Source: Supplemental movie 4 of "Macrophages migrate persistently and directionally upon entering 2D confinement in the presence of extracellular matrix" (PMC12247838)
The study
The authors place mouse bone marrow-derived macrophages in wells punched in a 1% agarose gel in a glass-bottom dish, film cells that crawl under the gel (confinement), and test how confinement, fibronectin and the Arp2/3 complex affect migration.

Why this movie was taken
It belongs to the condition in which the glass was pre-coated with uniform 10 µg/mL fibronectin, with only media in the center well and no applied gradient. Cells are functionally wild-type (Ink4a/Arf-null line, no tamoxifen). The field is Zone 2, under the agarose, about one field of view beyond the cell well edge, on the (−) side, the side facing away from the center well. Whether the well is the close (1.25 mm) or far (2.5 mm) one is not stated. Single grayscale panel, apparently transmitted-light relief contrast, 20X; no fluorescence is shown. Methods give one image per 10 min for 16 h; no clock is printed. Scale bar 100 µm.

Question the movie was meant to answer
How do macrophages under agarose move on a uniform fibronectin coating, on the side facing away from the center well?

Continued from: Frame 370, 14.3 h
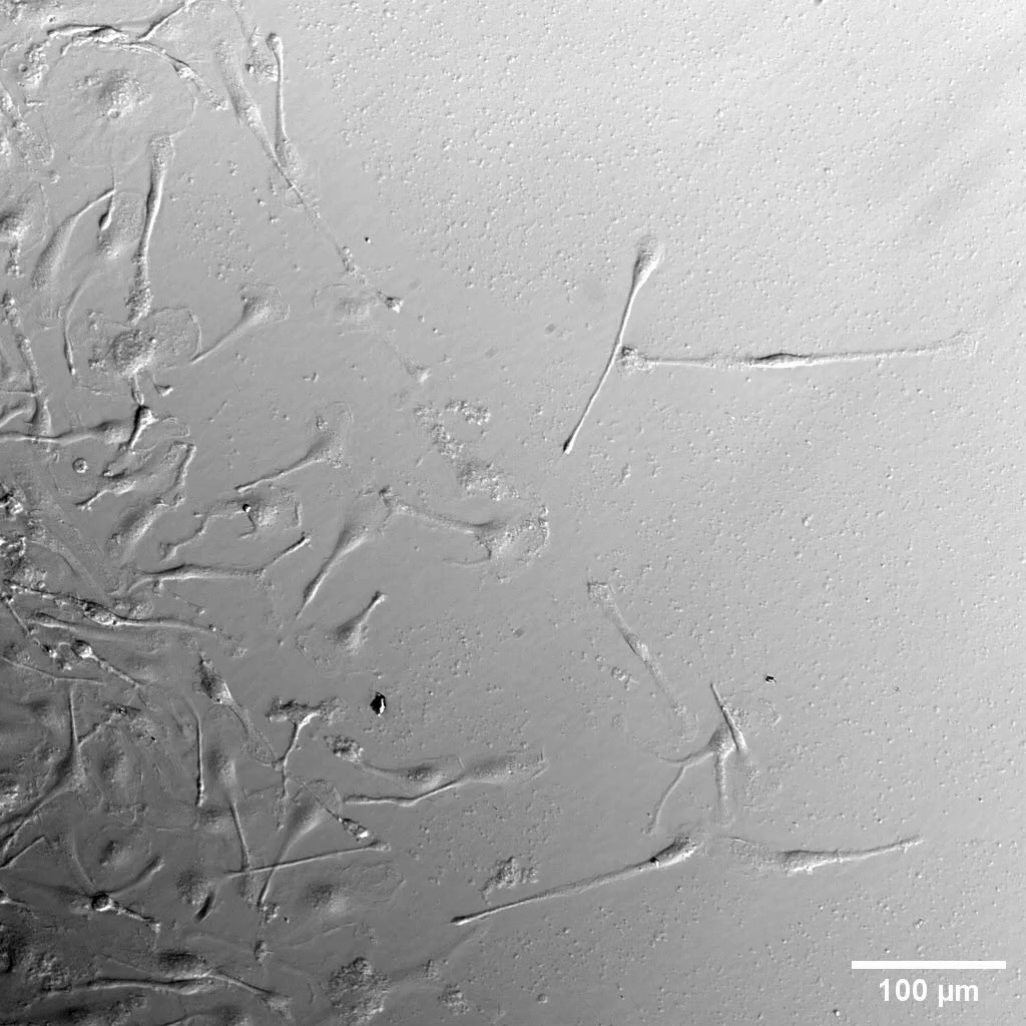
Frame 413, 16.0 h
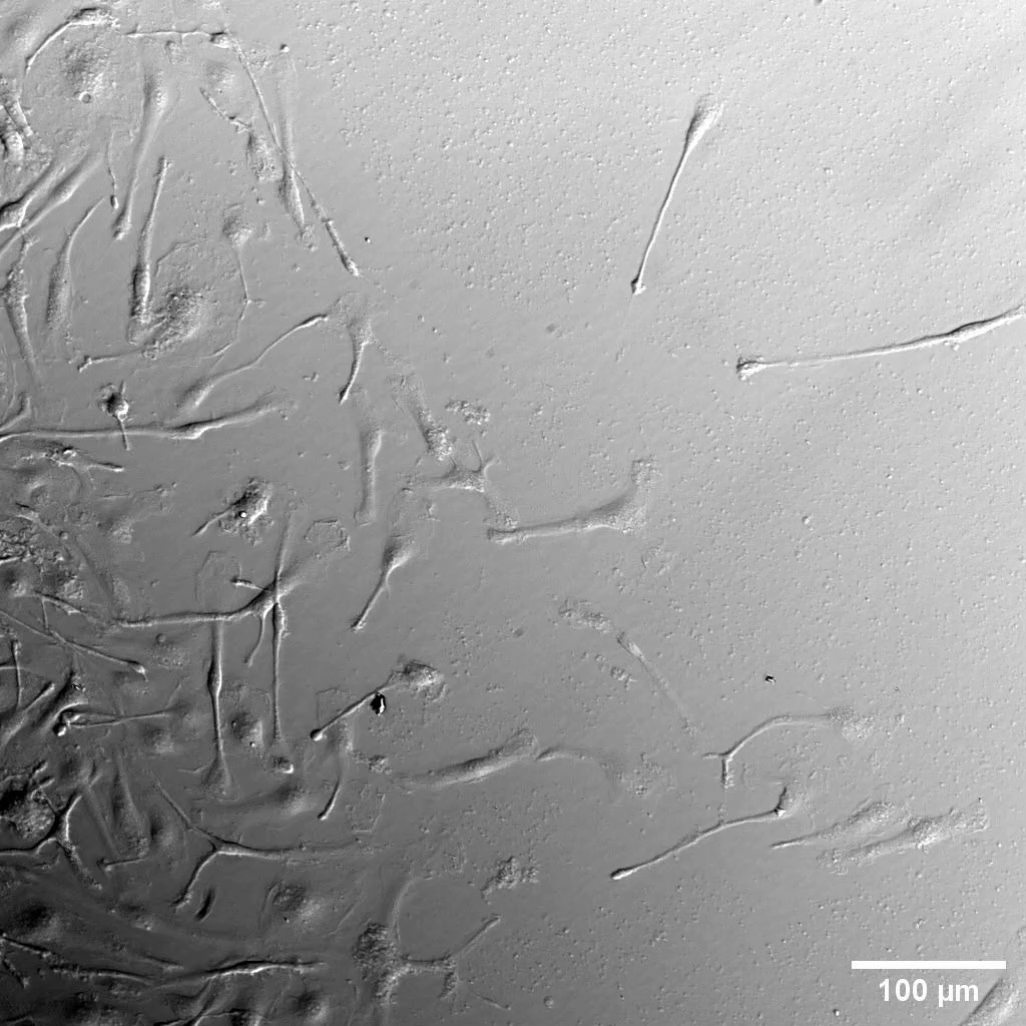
The lower outward macrophage restores its outward front: its outer end broadens by 15.1 h and its crowd-side end thins and advances. As near 12 h, its polarity weakens and then recovers along the same axis, perhaps as the old front regains actin assembly. Two cells lie there by 16.0 h, the second having pulled free of the nearby tangle at about 14.8-15.0 h. The cell approaching it draws its tail in at about 1 µm/min while its front advances more slowly, shortening by roughly a quarter.

Ahead of the crowd, a granular spindle-shaped cell probably divides under the gel: it rounds into a compact body by 14.8 h, shows a cleft by 15.0 h and is two bodies by 15.2 h. Both are spreading by 15.5 h and lie as two spread cells by 16.0 h.

The club-shaped cell keeps its heading at about 1 µm/min, and the elongated cell continues outward after their crossing. By the end, the macrophages have advanced as individuals, with a partial outward bias whose cause this movie cannot identify.

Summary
Macrophages crawl between fibronectin-coated glass and agarose by extending a thin, spread front and drawing in a narrow tail. In macrophages generally, branched actin drives the front, integrins grip fibronectin and myosin II helps free the rear; none of these is visible here.

At 0 h the cells crowd along one edge, with only a few ahead. By 2 h they are moving outward, often at about 1 µm/min. Between 4 and 10.5 h some fork, turn or reverse as their arms compete, while single-fronted cells go farthest and one is leaving the field by 10.5 h. Later, one outward cell twice stalls and spreads its rear (about 12 and 14 h), then recovers its outward front. Some tails hold, then slide in at up to about 3 µm/min, shortening the cell. One cell in the crowd rounds up and divides at 8.8–9.8 h and another at 11.2–12 h; two more probably divide from about 13.0 and 14.8 h, so proliferation adds to arrival. By 16 h the crowd is denser and individual cells are scattered to the far side of the field.

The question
Partly answered. On uniform fibronectin, on the side facing away from the center well, macrophages move as elongated, polarized individuals, often near 1 µm/min. Their spread is outward overall (compare 0, 8.3 and 16 h), but single headings vary: cells travel along the crowd's edge (4.0, 8.3 and 12.5 h), reverse (4–8.3 h), or fork and turn back (8.3–10.5 h). An applied gradient is therefore not needed for polarity or net spread.

The movie cannot say why spread is outward; empty space, crowding and self-made cues all remain possible. It lacks the opposite side and other coatings, and the fastest-spreading cells leave the field. Speeds are estimates from selected cells, not population measurements.

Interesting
1. Cells fork without an applied cue (4.0, 8.3 h), and one regains its old front after stalling. Competing fronts may be intrinsic to confined macrophages. I am confident in the forking, less so in the cause: the granular cell's reversal at about 3.3 h followed contact with neighbours. Imaging actin and myosin in isolated cells while inhibiting Arp2/3 or myosin II would test it.

2. Several cells cross without visible recoil (8.3, 12.5, 13.4 h). Contact repulsion may be weak, or cells may slide over one another. I am fairly confident about these crossings, but not how common they are. Tracking heading before and after many contacts, with confocal side views, would tell.

3. Macrophages seem to smooth the surface they cross. The fine bumps lose about half their contrast where cells have been, yet hardly change on ground no cell has visited (by 6 h and still at 15.7 h), so overall focus or illumination drift is unlikely. Cells may press down, move or ingest the material. It need not be fibronectin, since similar bumps appear in the media-only movie. The broad shading is a separate change: it also grows in the media-only movie with few cells, but not on the opposite side with a dense crowd, so cell number alone does not explain it. Labelled fibronectin and beads in the gel would show what is cleared and whether the gel shifts.

